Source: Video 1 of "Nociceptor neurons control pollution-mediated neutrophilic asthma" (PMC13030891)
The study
The authors model pollution-exacerbated asthma in mice by giving ovalbumin (OVA) with fine particulate matter (FPM) into the nose, and test what nociceptor sensory neurons do in the inflamed airway.

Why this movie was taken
It records alveolar macrophages in the lungs of living, anaesthetised, ventilated mice, through an intercostal window, by spinning-disk confocal microscopy (20x water objective, maximum-intensity projections of z-stacks). Red is PKH26, given intranasally on day 10 to label phagocytes. Mice were sensitised to OVA on days 0 and 7, challenged on days 14-16 and imaged on day 17. Labels name the condition: the first frame is Nav1.8WT control (littermate with nociceptors), the last is Nav1.8DTA OVA+FPM (nociceptors ablated). The conditions seem to be shown one after another, so field and mouse change; a Nav1.8WT OVA+FPM part probably lies between, but this is unsure. Each recording covers 1 h; the clock probably restarts with each. The scale bar has no printed length (20 µm in the matching figure).

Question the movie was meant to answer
How do labelled alveolar macrophages move over one hour, and does this differ between conditions?

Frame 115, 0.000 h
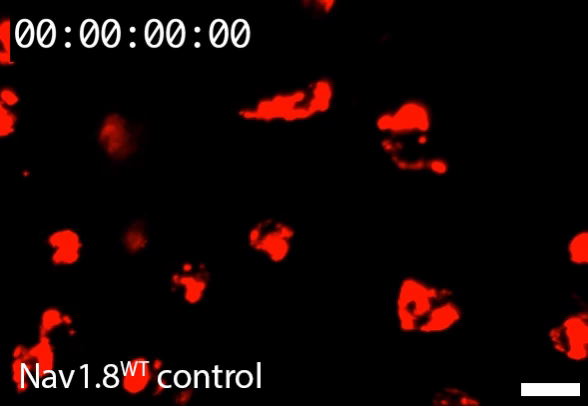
Alveolar macrophages are the resident phagocytes of the air spaces, living on the thin epithelium beneath the surfactant film, where they clear particles, debris and spent surfactant. In other live-lung studies they crawl within and between alveoli to reach inhaled material. Nav1.8-lineage nociceptors, mostly vagal in the airways, sense irritants and can release neuropeptides that alter immune cells. The experiment asks whether allergen plus particulates changes macrophage crawling, and whether removing these neurons alters that response. Nerves, epithelium and capillaries are unlabelled here.

This littermate control keeps its nociceptors and gives the baseline, probably without OVA or FPM. The macrophages are scattered, mostly singly, across dark, unlabelled lung, as expected of sparse sentinels rather than an inflammatory cluster. They engulfed PKH26 a week ago and still hold it as bright clumps and granules, probably in phagosomes and lysosomes; the dark hollows are probably nuclei or dye-free vacuoles. Because labelling preceded the challenge days, it should favour resident cells over later recruits.

Most cells are compact, but one is drawn out to a tapered tip, which could mean crawling or simply spreading along a curved alveolar wall. The two faint, blurred cells probably lie deeper or took up less dye. One frame cannot show motility.

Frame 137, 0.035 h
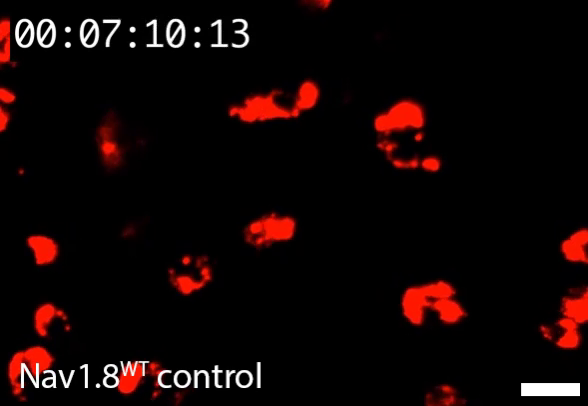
Over about 7 min on the movie's clock, the control macrophages show active but uneven surveillance: some crawl, while others mainly reshape in place. The whole field slides slightly, so only movement relative to steady neighbours counts. The compact cell on the left travels about half its own width beyond that shift, whereas the cell with the granule-lined hollow barely changes.

The drawn-out macrophage advances modestly toward its tapered end as a dark gap opens before its rear lobe, favouring crawling over static spreading. The central cell's dye-filled mass swings round its body, and a nearby cell spreads its granules into an open ring. Actin remodelling and organelle transport could produce this, although a cell turning on the curved wall would look similar.

One faint cell gains a bright focus while the other fades, probably from changes in depth. Baseline macrophages are therefore motile here without any obvious shared direction.

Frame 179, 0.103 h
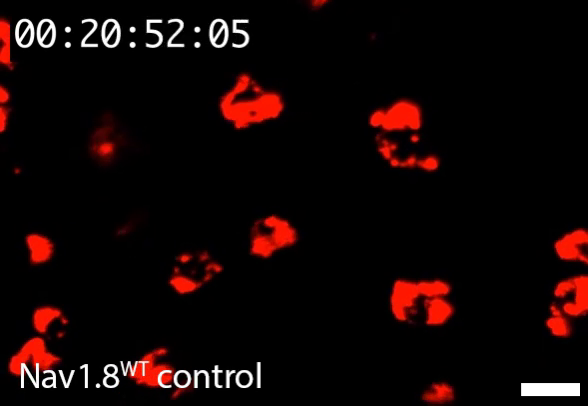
The control macrophages continue to patrol in short, uncoordinated bouts, and over these 14 min the drawn-out cell completes a move by bringing up its rear. Its trailing lobe steadily closes the gap, by roughly 10 µm if the bar is 20 µm, while the front advances little beyond the field's drift. Strands and granules bridge the gap before the dye masses rejoin, and the compact cell then forms an arm curving round a dark hollow. This strengthens the crawling interpretation: myosin-driven contraction probably pulls in the rear, and the arm may be a new protrusion.

The central macrophage withdraws its side extension and rounds up, its dye forming a crescent around an emerging hollow, probably the nucleus or a large vacuole. The granular cell beside it spreads slightly toward it. Meanwhile the left compact cell, which travelled earlier, now only drifts with the tissue, and the granule-lined cell remains settled. Baseline motility is therefore intermittent, with reshaping exceeding net travel.

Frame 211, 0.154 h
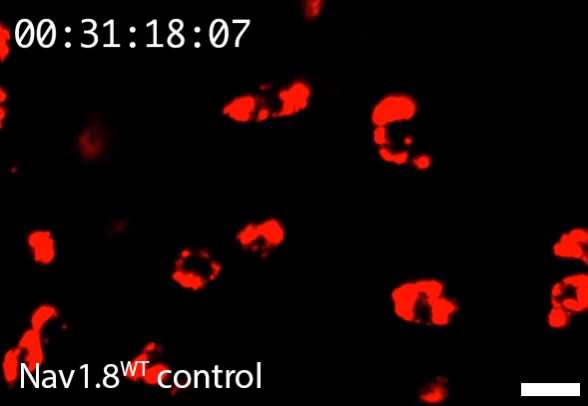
Over these 10 min the drawn-out control macrophage finishes its first move and turns back along its own track. After a last micrometre or two of advance, at about 24 min, its former rear becomes the front and pushes out by roughly 10 µm the way the cell came, while the end that had been leading holds its place. A dye-poor gap, probably the nucleus or a vacuole, opens between them, and the curved arm folds into the mass that now trails. A macrophage can evidently swap front and rear within minutes, as local searching would require, although the cue is not visible.

The central macrophage closes into a ring, then extends a faint process toward its steady granular neighbour. Brighter dye then fills this process and the cell shifts about 3 µm that way, fitting actin-led protrusion followed by organelle transport, though a chemical cue cannot be inferred.

The granule-lined cell stays put but gathers its granules into a near-continuous crescent, so settled cells still rearrange their contents. At the lower left, two adjacent macrophages stretch into one chain late on; contact or overlap in depth is likelier than fusion.

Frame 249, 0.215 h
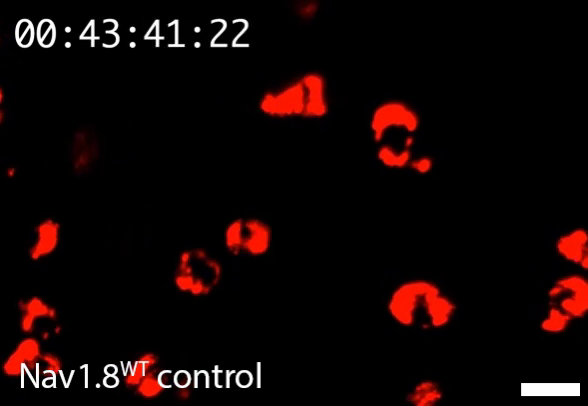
The drawn-out control macrophage completes its return in these 12 min, still moving opposite to its first advance. The end that led at first now trails and closes in steadily by roughly 12 µm (if the bar is 20 µm), while the new front holds almost still before stepping forward a few micrometres at about 37-40 min. The dye-poor gap narrows to a slit, a side lobe comes and goes, and the rear tapers into a tail behind a broad front. By about 42 min the cell's middle lies some 6 µm beyond where it began the hour. Rear contraction and front protrusion thus overlap without matching in pace, probably through myosin pulling and actin pushing, before the cell pauses.

The central macrophage keeps edging toward its granular neighbour, nearly closing the space but not touching it. Its hollow shifts from the underside to the opposite side, so the body or its organelles turn as it moves.

The settled granule-lined cell loses the granule bridge on one flank, splitting its dye into a cap and a cup, probably through organelle transport. At the lower left, the chained macrophages separate, supporting temporary contact or overlap over fusion.

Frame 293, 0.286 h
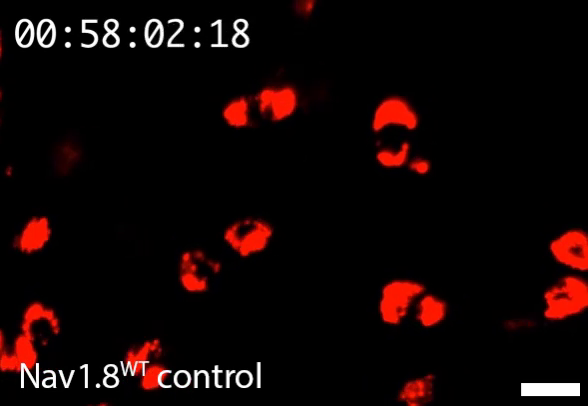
As their recorded hour nears its end, the control macrophages still behave independently. The drawn-out cell reverses again and retraces its first course, led once more by the narrow end that had been its tail, so it shuttles along one line rather than crossing the field. That end reaches out fastest at first, then both ends travel together, gaining about 10-13 µm while the settled granule-lined cell stays put. The slit opens into a strand-crossed gap, the leading dye mass shrinks and the rear one grows. Dye-filled organelles are probably shifting rearward around the nucleus or a vacuole as the body advances. From about 51 min a faint streak appears behind its rear, perhaps a trailing process or a deeper cell, and another appears beside the lower-right macrophages.

The central macrophage backs about 5 µm away from its granular neighbour by 46-49 min, then returns nearly to its start. Its earlier approach was therefore probably wandering, not sustained attraction.

The large macrophage at the lower right moves only slightly, but a cleft gradually divides its dye in two. With no visible separation of two whole cells, internal rearrangement is likelier than division.

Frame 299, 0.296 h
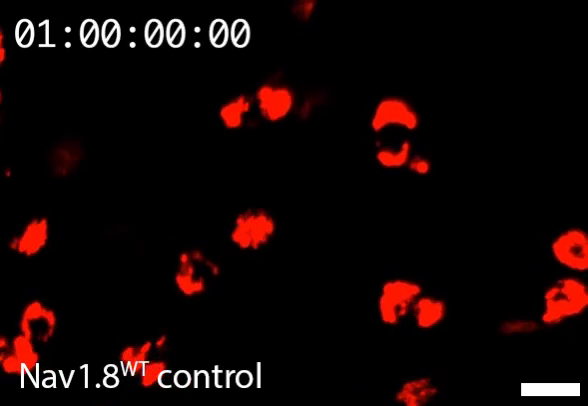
Over the control hour's last two minutes, the central macrophage rounds up and repacks its contents, showing how quickly these cells can rearrange. Its hollow shrinks to one edge within about 40 s and is gone by 80 s, leaving a compact, knobbly cluster of dye that has moved roughly 3 µm away from its granular neighbour. Myosin contraction probably draws the cell in while organelles shift over the nucleus or vacuole. In a maximum projection, dye lying above or below would hide the hollow, so the cell may simply have turned. Moving away again supports wandering over attraction.

The drawn-out macrophage creeps only about 1 µm further along its latest course. Its rear dye mass becomes smoother and the strands across the gap thin. The settled granule-lined cell is unchanged, and the cleft cell's two dye masses stay together, still favouring internal rearrangement over division.

Baseline surveillance thus ends the hour as it began: local, intermittent and uncoordinated.

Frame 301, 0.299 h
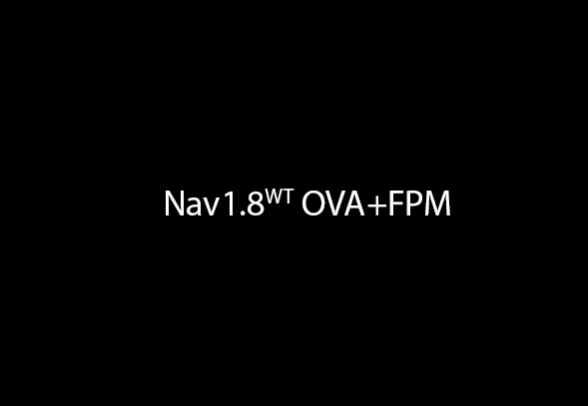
No macrophage is visible now: a title card ends the control recording, so the cells' disappearance is an edit, not death or departure. The card confirms that the next mouse keeps its Nav1.8 nociceptors but received OVA and FPM, settling the earlier doubt about a middle condition. Its cells will be different individuals in a different lung and cannot be followed on from the control.

In this mouse, macrophages will have met allergen and particles in an inflamed lung about a day after the last challenge. In other work, particle loading and inflammatory signals can either stimulate or impair macrophage crawling, so the direction of change cannot be assumed. The control's short, uncoordinated bouts are the baseline. Any difference here would reflect the combined challenge with nociceptors present, or variation between fields and mice; only comparison with the nociceptor-ablated, challenged mouse can address the neurons' contribution.

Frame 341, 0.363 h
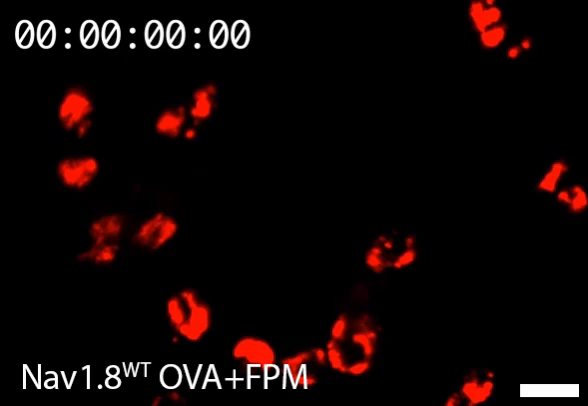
The macrophages of the challenged, nociceptor-intact lung appear here at the start of their own hour, so this frame gives their arrangement but not yet their movement. They still hold PKH26 a week after uptake, so dye-bearing phagocytes persist through allergen and particulates. Several dye masses lie in close pairs, which could be neighbouring cells or two ends of one stretched cell. Others form a loose arc round a dark space roughly 80 µm across (if the bar is 20 µm), probably following the wall of an unlabelled air space. This looks less solitary than the control, but one field cannot separate inflammatory gathering from local anatomy, and newly recruited cells would mostly be undyed.

Their shapes vary: one is a smooth, solid bean, while its larger neighbour holds dye in a broken ring about 17 µm wide round a hollow, probably the nucleus or a vacuole. Ingested FPM could also exclude dye, but cannot be identified here. Small separate dots may be granules in thin processes, or shed debris.

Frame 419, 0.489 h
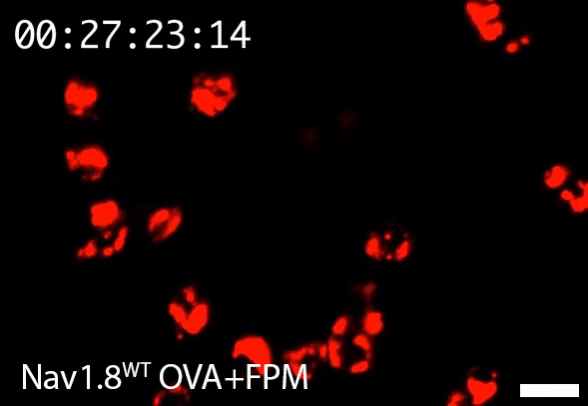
The macrophages of the challenged lung with intact nociceptors remain motile, but over these 27 min most probe and reshape while keeping their places around the air space. The upper pair of dye masses proves to be one stretched cell: strands bridge them by 9 min, then the rear draws in about 13 µm while the front advances about 5 µm, leaving one rounded granular body by about 22 min. Myosin-driven rear contraction probably explains this, as in the control.

A left-hand macrophage elongates, and from about 15 min a string of granules runs out from its outer edge. By 18 min the strand is no longer visible and a dye clump stands alone, about 14 µm from the cell centre; from 20 min it comes back, rejoins through strands and is drawn in by about 25. Because it left and returned along the same link, a brief exploratory process is much likelier than a passing neighbour. Below it, a faint cell dims, then returns as a dense mass beside granules, probably by moving in depth. The large ring cell's loose granules gather into a distinct lobe, or a second cell emerges there. The bean-shaped cell merely curves. Crawling is thus not abolished, but any change in speed needs tracking.

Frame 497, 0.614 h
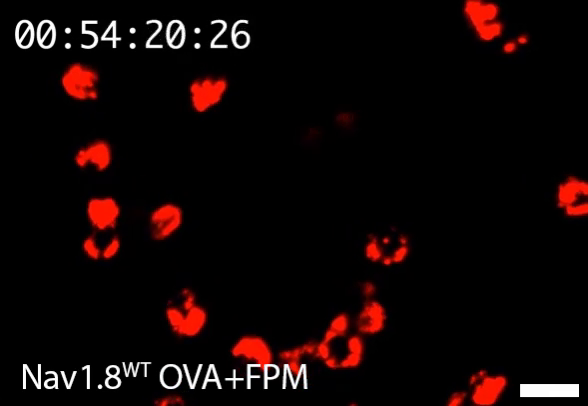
With nociceptors intact, the challenged macrophages keep crawling in short, local bouts, and most hold their places around the air space. Two left-hand neighbours move in turn. The one that earlier sent out the brief process shifts nearly 4 µm toward the air space by about 38 min and stops; it arches over a hollow and keeps an arm on its inner flank until about 50 min, withdrawing it by 54. The uppermost cell moves only about 1 µm until 40 min, then roughly 4 µm away from the others. This fits actin-led bouts, though the arching cell could be turning.

At the right edge, a separate-looking dye mass joins its partner between about 36 and 45 min, leaving one ring-like body. It is probably another stretched cell drawing in its rear, though overlap of two cells is possible.

The large ring cell consolidates its clumps into a smoother ring and shifts slightly away from its rounded lobe, so the lobe is now likelier a second cell. The beaded granules below the dense left-hand mass coalesce into two crescents. At about 46-49 min the outer crescent swings out by some 2 µm and the mass reaches down to the inner one, before both draw back; the three are probably one cell abandoning a move.

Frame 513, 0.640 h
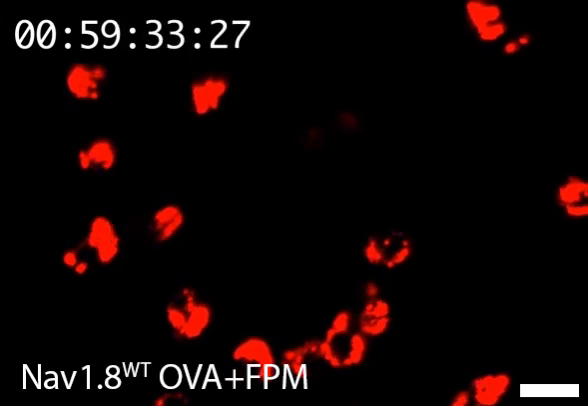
As their hour closes, most challenged macrophages with intact nociceptors hold position, but one on the left carries through a fast crawling move of the kind it abandoned a few minutes earlier. Its dense mass and two crescents act together as parts of one cell. The front leads: the outer crescent moves roughly 7 µm outward (if the bar is 20 µm), still joined to the main body by a thin dyed strand, and breaks into two clumps. The dense mass narrows from about 57 min, pours into the inner crescent by 58, and its rear edge draws in by about 6 µm by the end. Actin-driven extension followed by myosin-driven contraction would explain this order, with organelles squeezing past the dark hollow, probably a nucleus or vacuole.

Elsewhere, a granular cell on the arc opens a cleft through its dye, probably by internal rearrangement. Motility thus remains intermittent and unevenly shared after challenge, with cells still capable of rapid movement; whether average speed differs from the control needs tracking.

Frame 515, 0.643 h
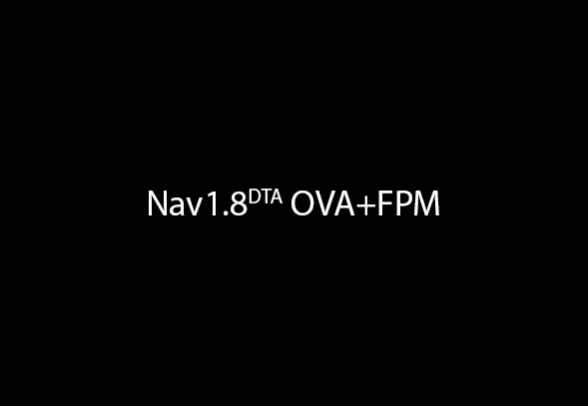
No macrophage is in view because a title card ends the challenged, nociceptor-intact recording, so the cells have not died or left. The next macrophages belong to a different mouse, given the same OVA and FPM but lacking Nav1.8-lineage neurons.

In such mice, diphtheria toxin A made inside these neurons blocks protein synthesis by inactivating elongation factor 2, and the neurons die. The loss usually begins around birth, so the lung has probably developed and been sensitised without them. Macrophages should not make the toxin themselves, so any effect on them is probably indirect, through missing neuropeptides such as CGRP or substance P, lost reflexes or altered inflammation.

The fair comparison is with the challenged mouse just seen, whose cells mostly held position but sometimes crawled quickly. No unchallenged, ablated mouse has been shown, so a difference could also reflect baseline neuron loss, or variation between mice and fields.

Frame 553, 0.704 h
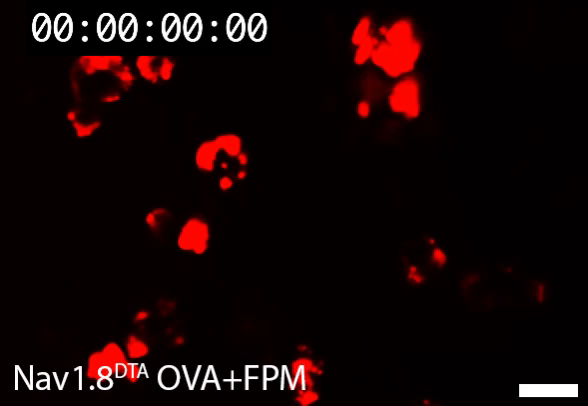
The macrophages of the challenged lung without Nav1.8 nociceptors now appear at the start of their own hour, so this frame shows their distribution and dye content but no movement. They still hold PKH26 a week after uptake, so dye-bearing phagocytes persist here without these neurons.

Most lie singly or in loose pairs, but several dense dye masses crowd together at the upper right, either as touching cells or as neighbours overlapping in depth. One macrophage carries its dye as a thick cap with separate granules around a hollow, in all about 17 µm across (if the bar is 20 µm), and the hollow is probably a nucleus or dye-free vacuole. A compact, solid cell sits nearby. Others are faint, broken rings, probably deeper or holding less dye.

This range of shapes resembles both earlier mice, so neuron loss has no obvious effect on form in this field. The compact cell and the capped cell, well separated from the rest, should be useful for judging crawling.

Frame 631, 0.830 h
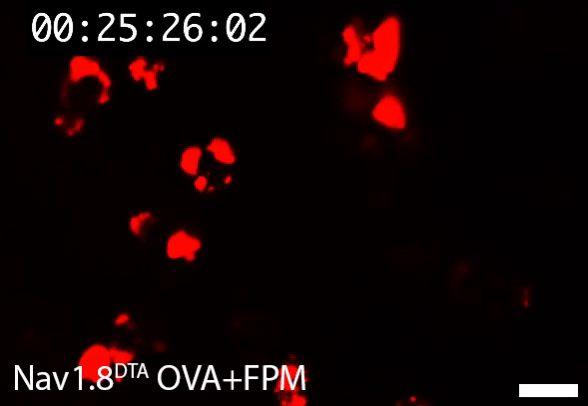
Over these 25 min, the challenged macrophages without Nav1.8 nociceptors mostly reshape in place. Nearly all share one tissue slide of about 4-5 µm (if the bar is 20 µm), and against it the compact cell shifts only 1-2 µm. The capped macrophage hardly travels either, but its cap notches by 8 min and splits into two masses by 13 that spread around the hollow, probably through organelle transport.

The lower dense cell of the crowded group shows the quickest change. A dye dot about 14 µm from its centre waits until about 14 min, then moves some 3 µm toward the cell in little more than a minute, joins it through a narrow neck before 16 min and is absorbed by about 18. This fits myosin-driven retraction of a thin process with dye at its end, or capture of a dyed fragment. A shorter tip then points from the opposite flank and shrinks toward 25 min.

The isolated faint macrophage gathers its two clumps, then dims to a barely visible haze between 17 and 25 min, probably sinking below the imaged depth; death cannot be inferred.

Probing and reshaping thus persist without these neurons, though no long crawl has appeared yet.

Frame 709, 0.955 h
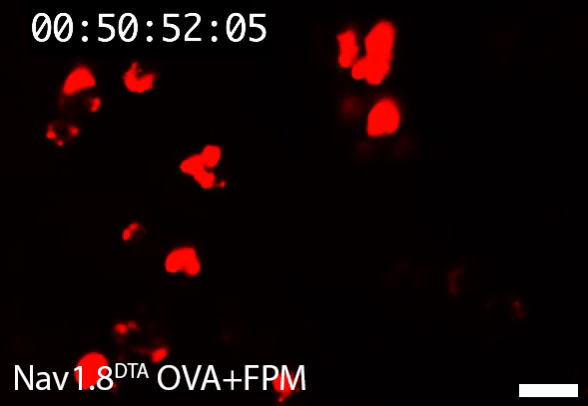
The challenged macrophages without Nav1.8 nociceptors make short moves, but most still reshape around nearly fixed positions. Judged against its capped neighbour, the compact cell steps about 4 µm away (if the bar is 20 µm), mostly between 29 and 34 min, then stops and flattens into a notched bean, fitting a brief actin-driven crawl.

The largest shift of dye is beside the dense lower-left macrophage. Between 30 and 34 min an adjoining lobe and a granule stream as strands to the far side of a faint, broken ring, leaving two masses each about 10-12 µm further off. They hold until 42 min, then granules reappear on the near side by about 47-50. Faint foci already marked this ring, and its outermost edge shifts only about 2 µm, so dye-filled organelles probably cross one broad cell whose near edge is drawn in and refilled; a partial crawl is not excluded.

The formerly capped cell draws its scattered masses inward, reopens gaps, and by 51 min forms a three-lobed clump with its hollow hidden, through contraction or turning. The crowded group's lower cell rounds up; another small tip appears at about 36-42 min and is withdrawn by 47.

Motility therefore remains intermittent without these neurons; its average speed needs tracking.

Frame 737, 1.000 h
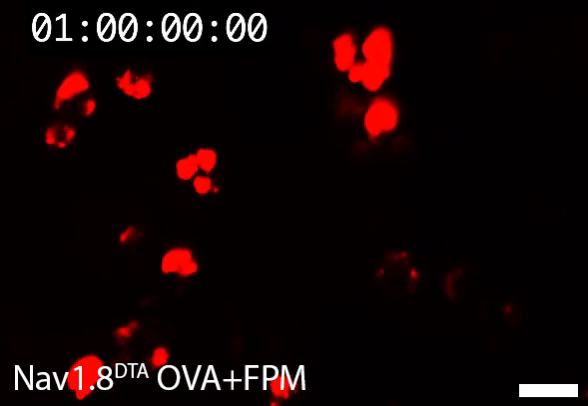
The challenged macrophages without Nav1.8 nociceptors finish their hour by repacking their contents in place. The compact cell moves only with the tissue, so its earlier step was brief. The formerly capped macrophage undoes its recent clustering: its three lobes round up from about 55 min, and by 60 the lower one is separated by a dark gap. They probably remain parts of one cell, with organelles moving aside around the nucleus or a vacuole.

At the upper left, the dome-shaped dye mass extends a roughly 5 µm tail (if the bar is 20 µm) along a dark hollow. With the small clump opposite, it probably outlines one cell. The granular cell below draws into a tighter ring.

A ring of granules about 14 µm across emerges from 57 min where the isolated faint macrophage had dimmed by 25 min. A dim haze stayed at that site throughout, so this is probably the same cell rising back into the imaged depth, neither lost nor newly recruited.

Macrophages thus remain active without these neurons, but in this field mostly locally, with no sustained crawl like the control's drawn-out cell. Only tracking across mice can attribute that difference to challenge or nociceptor loss.

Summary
Alveolar macrophages patrol the air spaces and engulf debris; here PKH26 retained from day 10 marks them. In all three recordings they move intermittently and without a shared direction, often reshaping or repacking dye-filled organelles without travelling.

In the nociceptor-intact control, one drawn-out macrophage shuttles along a single line: about 12 µm one way by 24 min (if the bar is 20 µm), about 18 µm back by 42 min, then roughly 12 µm along its first course again, swapping front and rear each time. A granule-lined cell stays settled throughout.

In the challenged, nociceptor-intact lung, most macrophages hold their places around a dark space, but one stretched cell draws in its rear by about 22 min, two neighbours shift about 4 µm in turn, and another advances about 7 µm after 54 min, having abandoned the same move at 46-49 min.

In the challenged lung without Nav1.8 nociceptors, a compact cell steps about 4 µm, mostly between 29 and 34 min, then stops. Dye at the lower left shifts 10-12 µm by 34 min, probably within one broad cell; the rest mostly remodel in place. Actin protrusion and myosin contraction probably drive these movements, but neither was imaged.

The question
The movie answers partly. It shows clearly how the macrophages move: short, local, uneven bouts with much reshaping, in every condition (control 0.000-0.296 h; challenged, nociceptor-intact 0.363-0.640 h; challenged, nociceptor-ablated 0.704-1.000 h). It does not show a clear difference. With drift removed, a typical cell's dye outline shifts about 1.8 µm in 10 min in the control (six cells, 0.9-5.8), 1.7 µm after challenge (seven, 0.9-2.5) and 1.1 µm after challenge without nociceptors (five, 0.7-3.7). The ranges overlap, and the highest control value is the shuttling cell alone, while the highest ablated value is mostly dye moving inside one cell. Each condition is one field, presumably from one mouse, with cells changing depth. Without an unchallenged, ablated mouse, baseline neuron loss cannot be separated from an altered response to challenge. Tracking across mice is needed.

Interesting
1. Motility is unequal among neighbours, and the most active control cell goes nowhere far: it covers its path back and forth and ends about 4-8 µm from its start, while the granule-lined cell stays put. This could reflect confinement by the alveolar wall, distinct subsets or adhesion; sessile, wall-attached alveolar macrophages have been described in live lungs (PMC12890529). I am sure of the contrast, unsure of the cause. Longer three-dimensional tracking with labelled epithelium and CD11c or Siglec-F would test it.

2. Dye-filled compartments repeatedly switch between caps, rings and split masses around a hollow, sometimes within about a minute (control, 58-60 min), and in the ablated lung dye crosses a whole cell in about 4 min (30-34 min). Organelles may be moving round the nucleus or a vacuole, or the cell may be turning. This means dye position alone can mimic crawling. Nuclear, membrane and lysosomal labels with fast z-stacks, plus microtubule inhibition, would separate these.

3. Outlying dye clumps are drawn into cells in both challenged lungs. With nociceptors intact, one clump leaves along strands and returns (15-25 min), so it is probably a probing process. In the ablated lung, a dot about 14 µm from a cell's centre moves in and is absorbed between 14 and 18 min, which could be a retracted process or a captured fragment, including material from other macrophages. Confidence is moderate for the first, low for the second. A membrane reporter with separately labelled particles would distinguish them.

